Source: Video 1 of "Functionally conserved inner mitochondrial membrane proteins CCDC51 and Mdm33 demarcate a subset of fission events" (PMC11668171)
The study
The authors ask whether CCDC51, a human protein of the inner mitochondrial membrane, and the yeast protein Mdm33 have related roles in mitochondrial shape and dynamics. They deplete or overexpress the proteins and image mitochondria in human cell lines and in yeast.

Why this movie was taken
It is one of three example time-lapses that follow mitochondria live in U2OS (human osteosarcoma) cells in which CCDC51 is stably depleted by CRISPR interference (CRISPRi). The cells were transiently transfected with two markers: mCherry-OMP25 (magenta), for the outer mitochondrial membrane, and mito-HaloTag labelled with JF646 dye (green), for the mitochondrial matrix; overlap looks white. Single panel, single confocal plane, live at 37°C; no control cell is shown. The printed clock runs from 0 to 118 sec, with frames about 2 s apart. Scale bar 3 µm.

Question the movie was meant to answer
In a cell depleted of CCDC51, how do the shape and connections of mitochondria, seen by outer membrane and matrix markers, behave over about two minutes?

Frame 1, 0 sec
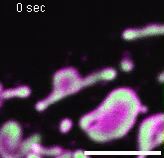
Mitochondria are double-membrane organelles. The outer membrane, marked by mCherry-OMP25, encloses the inner membrane, where CCDC51 resides, and the inner membrane surrounds the matrix, marked by mito-HaloTag. In typical cultured human cells they form slender tubules remodelled by fusion (mitofusins outside, OPA1 inside) and DRP1-driven division, in which both membranes must be divided. In yeast, loss of Mdm33 is known to give giant rings and hollow spheres that enclose cytoplasm (PMC4680886). This movie asks how human mitochondria hold or change their shape and connections when CCDC51 is depleted.

At the start, this cell has a mixed population. Some mitochondria are ordinary-looking tubules with matrix-rich, bulbous ends, and others are small separate bodies. The largest is a flattened or cup-like body, roughly 2.8 µm long. Its outer membrane signal is about equal over centre and rim, while its matrix signal falls to less than half in the centre. Its neighbour at the cropped edge looks similar, and one tubule swells midway into a smaller version. Because outer membrane covers the centres, these are not simple open rings; probably thin sheets or bowls are seen face-on, with little matrix between the membranes in the middle, which one optical plane cannot settle. A small outer-membrane-rich nub projects from the large body. These shapes predate filming, and without a control cell their link to CCDC51 loss remains an inference.

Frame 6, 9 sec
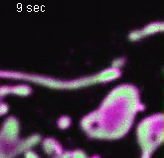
The mid-tubule swelling turns into a tubule within seconds, so this flattened form is a reversible state of a mitochondrion rather than a fixed one. It narrows slightly until 5 sec. By 7 sec it is gone and a thin tubule runs from its site, leaving a three-way branch. By 9 sec the new arm has reached beyond the cropped edge and the short old arm has been absorbed. The new arm grew about 1.6 µm in about 2 s, a speed that suggests a microtubule motor pulled the membrane out, with the swelling supplying the membrane and matrix. In other cells the kinesin KIF5B extends and retracts such thin tubules from mitochondria (PMC7478960). Mito-HaloTag continues along the arm, so the matrix was drawn out too.

The large body keeps its matrix rim, matrix-poor centre and nub. At its narrow end, a gap depleted of both markers becomes rounder, with matrix now separating it from the centre, probably a real perforation or deep indentation. A small mitochondrion now touches the tubule's bulbous end, but contact alone does not show fusion.

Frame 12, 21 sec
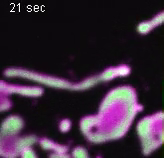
The pulled-out arm now recoils, while the small mitochondrion joins or overlaps the tubule's opposite end. At 13 sec the tubule thins to mostly outer membrane between two matrix-rich stretches. By 15 sec matrix fills it again, so the constriction relaxed without division. By 19 sec the arm's free end is back in view and thicker, as expected if a motor had let go, though a cut beyond the crop would look similar.

The small mitochondrion stays distinct until 13 sec, then blends into the tubule's end. By 21 sec both markers run through it, but the tip remains richer in outer membrane signal than the matrix-rich stretch behind it. Fusion is therefore possible but unproven; tight docking or overlap could look the same.

At 13 sec only, a cleft about 0.35 µm deep cuts both markers in the large body's rim beside the nub, and by 15 sec it has closed. Probably the membrane folded in as the nub was tugged, though movement during the scan could mimic this. Otherwise the body keeps its rim, centre and nub, while its narrow lobe hooks more sharply. The gap again borders the centre, so the matrix bridge noted at 9 sec was not stable. Its neighbour loses its stalk from view by 13 sec, through retraction or an unseen break.

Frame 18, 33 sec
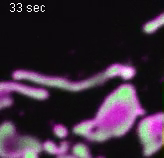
The large flattened mitochondrion is deforming without losing its internal layout. Its hooked lobe straightens and draws to a point by 33 sec, its opposite end tapers, and the nub gains a broad, tent-like base. Pointed corners suggest local pulling, probably by motors or cytoskeletal attachments, but tension in the membranes was not measured. The matrix rim, matrix-poor centre and small gap persist throughout, so the flattened architecture tolerates bending and stretching. This contrasts with the mid-tubule swelling that unfolded within seconds.

At the long tubule's tip, the outer-membrane-rich body bends away at 33 sec and is again marked off from the matrix-rich stretch. That weakens the case for full fusion and favours docking or a narrow connection. The recoil has given way to a slow drift of the whole tubule, with little shortening.

Below, a small mitochondrion and a neighbour's upturned end approach, meet around 29 sec and are apart by 31 sec. This is a brief contact; any exchange of contents is unproven.

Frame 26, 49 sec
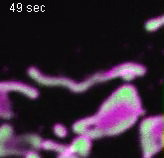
The matrix compartment of the large mitochondrion is opening toward its nub. The matrix-poor centre narrows into an oblique band and by 47 sec reaches the nub, nearly interrupting the matrix rim there; the small gap flattens into a slit. Probably the body is being pulled or tilted, so the rim is less fixed than the earlier notes implied, though a shift in the optical plane could contribute.

The long tubule moves lengthwise toward its docked end and buckles, as if its trailing end advances faster than its middle can straighten. At the docked end, a rod lines up with the tubule by 39–43 sec. By 47 sec a matrix-containing arm passes over a small bump, with outer membrane signal concentrated between them. This could be a new branch after fusion or one mitochondrion sliding past another; the boundary favours sliding.

A matrix-rich bulb rises to touch the large body by 47 sec and appears linked to the smaller mitochondria beside it. Neither contact proves a shared matrix.

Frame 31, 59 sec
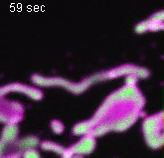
The large flattened mitochondrion gains a second lasting contact, now with the group at the long tubule's end. The small matrix-containing bump beneath the overlying arm meets its tip at 53 sec and by 59 sec bridges the two as a bead. Outer membrane signal marks the bead's junctions, so tethering or docking fits at least as well as fusion. The matrix-rich bulb at its other end has also stayed attached, longer than the brief touch seen earlier.

Matrix again separates the centre from the nub by 55 sec, so the earlier near-opening was reversible. The gap disappears between 57 and 59 sec, leaving outer-membrane-rich signal at the root of the rounded lobe. Probably the lobe folded against the body; closing of a true perforation or tilting could look alike.

At the cropped edge, another matrix-poor flattened body draws partly away from a curved tubule while meeting the matrix-rich body below by 57 sec. Flattening therefore does not prevent mitochondria from moving and exchanging partners.

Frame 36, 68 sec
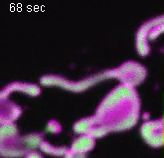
The docked end of the long tubule flattens into a disc within about 2 s, the reverse of the unfolding seen near the start, so mitochondria in this cell can switch between tubule and flattened form in either direction. At 61 sec the arm and bead are still distinct; by 63 sec they have been replaced by a disc that persists to 68 sec. Its outer membrane signal is even, while matrix drops to about 60% of the ring level in its centre, the same layout as the large body. Probably arm and bead merged or collapsed together, pooling their membrane, though rotation of an already curved sheet into the plane could contribute.

The disc stays joined to the large body through an outer-membrane-rich junction, but mito-HaloTag remains about a third brighter on the large body's side. This favours docking without free matrix mixing, although a thinner matrix layer in the disc would also look dimmer.

The gap beside the narrow lobe reappears from 61 sec, arguing against permanent sealing. The large body draws away from its nub, which looks separate by 66–68 sec beside the neighbour; scission or an unresolved tether could explain this. Another tubule's tip peels from its companion and extends toward the disc without touching it.

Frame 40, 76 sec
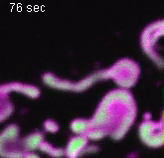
The disc lets go of the large flattened mitochondrion, after a contact that began through the bead at about 53 sec. Their outer-membrane-rich junction narrows through 74 sec, and by 76 sec only a dim seam remains. The large body's end rounds off, as if a pull had been released. The disc's matrix never brightens toward its partner's level, which supports docking over fusion with matrix mixing, although a thin membrane tether could remain unresolved. The disc keeps its matrix ring and matrix-poor centre, so the contact was not needed to hold this shape.

At the large body's opposite end, the matrix-poor centre spreads to the lower margin by 76 sec, leaving the rim open like a horseshoe beside the narrow lobe, which rounds into a matrix-rich bulb on a short neck. Probably the sheet is reshaping or tilting. The shed nub now abuts the neighbour, consistent with transfer by docking. The tubule that had been approaching the disc curls away instead, its dimming tip reaching the cropped edge.

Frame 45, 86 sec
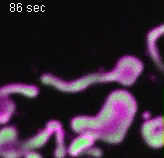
The large flattened mitochondrion draws its own narrow lobe back into its rim. The lobe has belonged to this body since the start, so this is reshaping within one organelle and not evidence of fusion. At 78 sec the lobe is a round, matrix-rich bulb on a short neck; by 80 sec the neck has widened and matrix runs broadly into the rim. Both markers had remained continuous through the neck, and the lobe's peak matrix signal falls by only about a fifth to 84 sec, as expected when a bulb spreads out. Unfolding of a folded lobe or slight tilting would also fit. The brighter mitochondrion just beneath, which is the matrix-rich bulb that docked earlier, stays bright and bounded, so it has not shared its matrix and bleaching does not explain the dip.

A dark space now separates the disc from the large body, confirming release, and both keep their matrix-poor centres.

Nearby, a matrix-rich tubule reaches a lone small mitochondrion at 78 sec and stays attached. By 86 sec a second arm joins it, making an inverted V. Outer membrane signal dominates this apex, so docking remains possible. At the cropped edge, another flattened body stretches to its neighbour at 78 sec and withdraws by 80 sec.

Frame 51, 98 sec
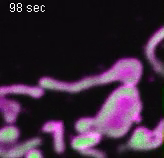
The large mitochondrion re-docks with the disc and regains contact with its nub, so these partnerships are reversible. The disc closes in from about 90 sec, and by 98 sec an outer-membrane-rich junction joins them without visible mixing of matrix. The nub stays by the neighbour until 94 sec, lies between the two at 96 sec and sits on the large body by 98 sec as the neighbour pulls away. A tether too thin to see may have held it throughout. The neighbour itself, until now a flattened body with a C-shaped matrix, becomes ragged at 96 sec and begins to open by 98 sec.

The narrow lobe rounds up and necks down again from 94 sec, and its matrix signal recovers most of the dip seen around 84 sec. It stays attached. This resembles the bulb seen at 76–78 sec, so a repeated change of shape fits better than a committed step toward division. The horseshoe-shaped rim closes again by 96 sec, and a faint matrix bridge then splits the centre.

The inverted V breaks. An outer-membrane-rich link thins through 94 sec and is gone by 96 sec, fitting undocking or division; DRP1 was not imaged. The long tubule's bend briefly sprouts a small outer-membrane-rich protrusion at 96 sec, probably a passing tug.

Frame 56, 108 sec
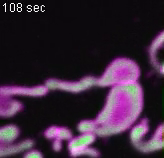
The large mitochondrion settles into a wider dock with the disc, yet their matrices stay separate. The outer-membrane-rich junction broadens into a seam, while mito-HaloTag gathers in a cap on the large body's side and the disc stays dimmer. The faint matrix bridge across the large body's centre is gone by about 104 sec, so it was transient. The narrow lobe remains attached without further necking, which weakens the case for imminent division, and a small gap dimmed in both markers shows again at its root from 100 sec.

The neighbour finishes opening from a flattened body into a U-shaped hook by 102–104 sec, with empty cytoplasm now inside the curve. This is a third change of form in this cell, again over a few seconds. The nub appears to return to this hook. The large body's flank is drawn into a corner at 102–106 sec, then smooths by 108 sec as the hook carries an outer-membrane-rich tip away, as expected if a tether pulled and released.

At the cropped edge, a flattened body shoots out a thin, matrix-containing tubule over 1 µm long by 104 sec and has mostly withdrawn it by 106 sec, probably a brief motor pull. Above it, two tubules meet end to end by 106–108 sec; fusion is unproven. The former inverted V's remnant becomes three-armed, its hub still outer-membrane-rich.

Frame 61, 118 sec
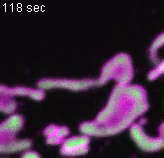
The docked disc is being drawn out under tension, and its ring opens as its dock narrows. The long tubule loses its buckles and straightens, the outer-membrane-rich seam shrinks from about 110 sec to a slim stalk, and by 118 sec the disc is a bent arch whose matrix-poor centre reaches the stalk. Probably the tubule is pulling one way while the large body leans the other, though tilting could contribute. The stalk holds, and the matrix cap stays on the large body's side.

The narrow lobe straightens into line with the rim, its neck relaxing, so division is not under way. The nub stands apart again from 112 sec as a small body between hook and large body, with the same faint matrix signal it had when first shed, so its return to the neighbour was at most loose. The tubules that met end to end slip past each other with separate tips, arguing against their fusion.

The three-armed remnant compacts into a clump. The large body keeps its matrix rim, its matrix-poor centre and its even outer membrane to the end, a persistent architecture amid shifting partners; without a control, its dependence on CCDC51 loss remains inferred.

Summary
Mitochondria balance membrane tension, pulling by the cytoskeleton, fusion and division, and their outer and inner membranes must change shape together. In this CCDC51-depleted cell, tubules coexist from 0 sec with flattened or cup-like mitochondria, whose matrix forms a rim around a matrix-poor centre while outer membrane covers both evenly. By 7 sec a mid-tubule swelling had unfolded into a thin tubule, growing about 1.6 µm in about 2 s, probably pulled by a motor. At 61–63 sec the long tubule's end became a disc, and at 96–104 sec a flattened neighbour opened into a hook, so mitochondria here change between the two forms in both directions. The large body kept its layout as it stretched (33 sec), its rim opened (76–86 sec) and it closed again (96 sec). It met the tubule's end through a bead from 53 sec, released the resulting disc at 76–80 sec and docked again by 98 sec. By 118 sec that disc was an arch held by a narrow stalk. Matrix-rich and dimmer partners mostly stayed distinct. The body's own narrow lobe rounded into a bulb and spread back at 80 sec with both markers continuous throughout, which is reshaping of one organelle, not fusion.

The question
The movie answers the descriptive question partly. In this cell, the large flattened mitochondrion persists for two minutes (0, 33, 68, 86 and 118 sec), while smaller ones interconvert with tubules (0–7, 61–63 and 96–104 sec). Contacts are dynamic and reversible: the disc is docked at 68 sec, free at 86 sec and docked at 118 sec. Complete fusion is nowhere proven. The inverted V's separation by 96 sec could be division or undocking. One plane cannot distinguish sheets, bowls and tilted rings. The study's two sister movies of depleted cells show similar matrix-rimmed bodies, so this cell is not a lone oddity. With no control cell, the movie still cannot show that CCDC51 loss causes these shapes or changes fusion or division rates; marker overexpression or stress could also contribute.

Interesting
First, the large body's centre holds less than half the rim's matrix signal under an equal outer membrane signal (0–118 sec). A thin sheet or bowl would give this. In uncoupled HeLa cells, tubules become bowl- or vase-like mitochondria whose thin matrix also looks like a ring by light microscopy, without fusion or division (PMC5762872). CCDC51 has been identified as the pore of a mitochondrial potassium channel (PMC9193220), and its deletion in HeLa cells widened cristae and made membrane potential unstable (PMC10794173), so loss of potential or ion balance is an alternative to a direct shaping role. A membrane-potential dye with correlative electron tomography, in control and rescued cells, would test this.

Second, the disc and large body share an outer-membrane-rich junction while their matrix signals remain unequal (68 and 98–118 sec). Docking, or outer membrane fusion stalled before inner membrane fusion, could explain this, and a thinner matrix in the disc could exaggerate the difference. I am moderately confident that matrix mixing is limited, but not of the cause. Photoactivating matrix and outer membrane markers separately in one partner, with and without mitofusins or OPA1, would tell.

Third, tubules and flattened forms convert within seconds. Conversion by membrane pulling seems likely at 5–7 sec, since KIF5B draws thin tubules from mitochondria in other cells (PMC7478960); at 61–63 sec, merging or rotation remains possible. Fast volumetric imaging with labelled microtubules, plus microtubule depolymerisation or kinesin inhibition, would separate these explanations.

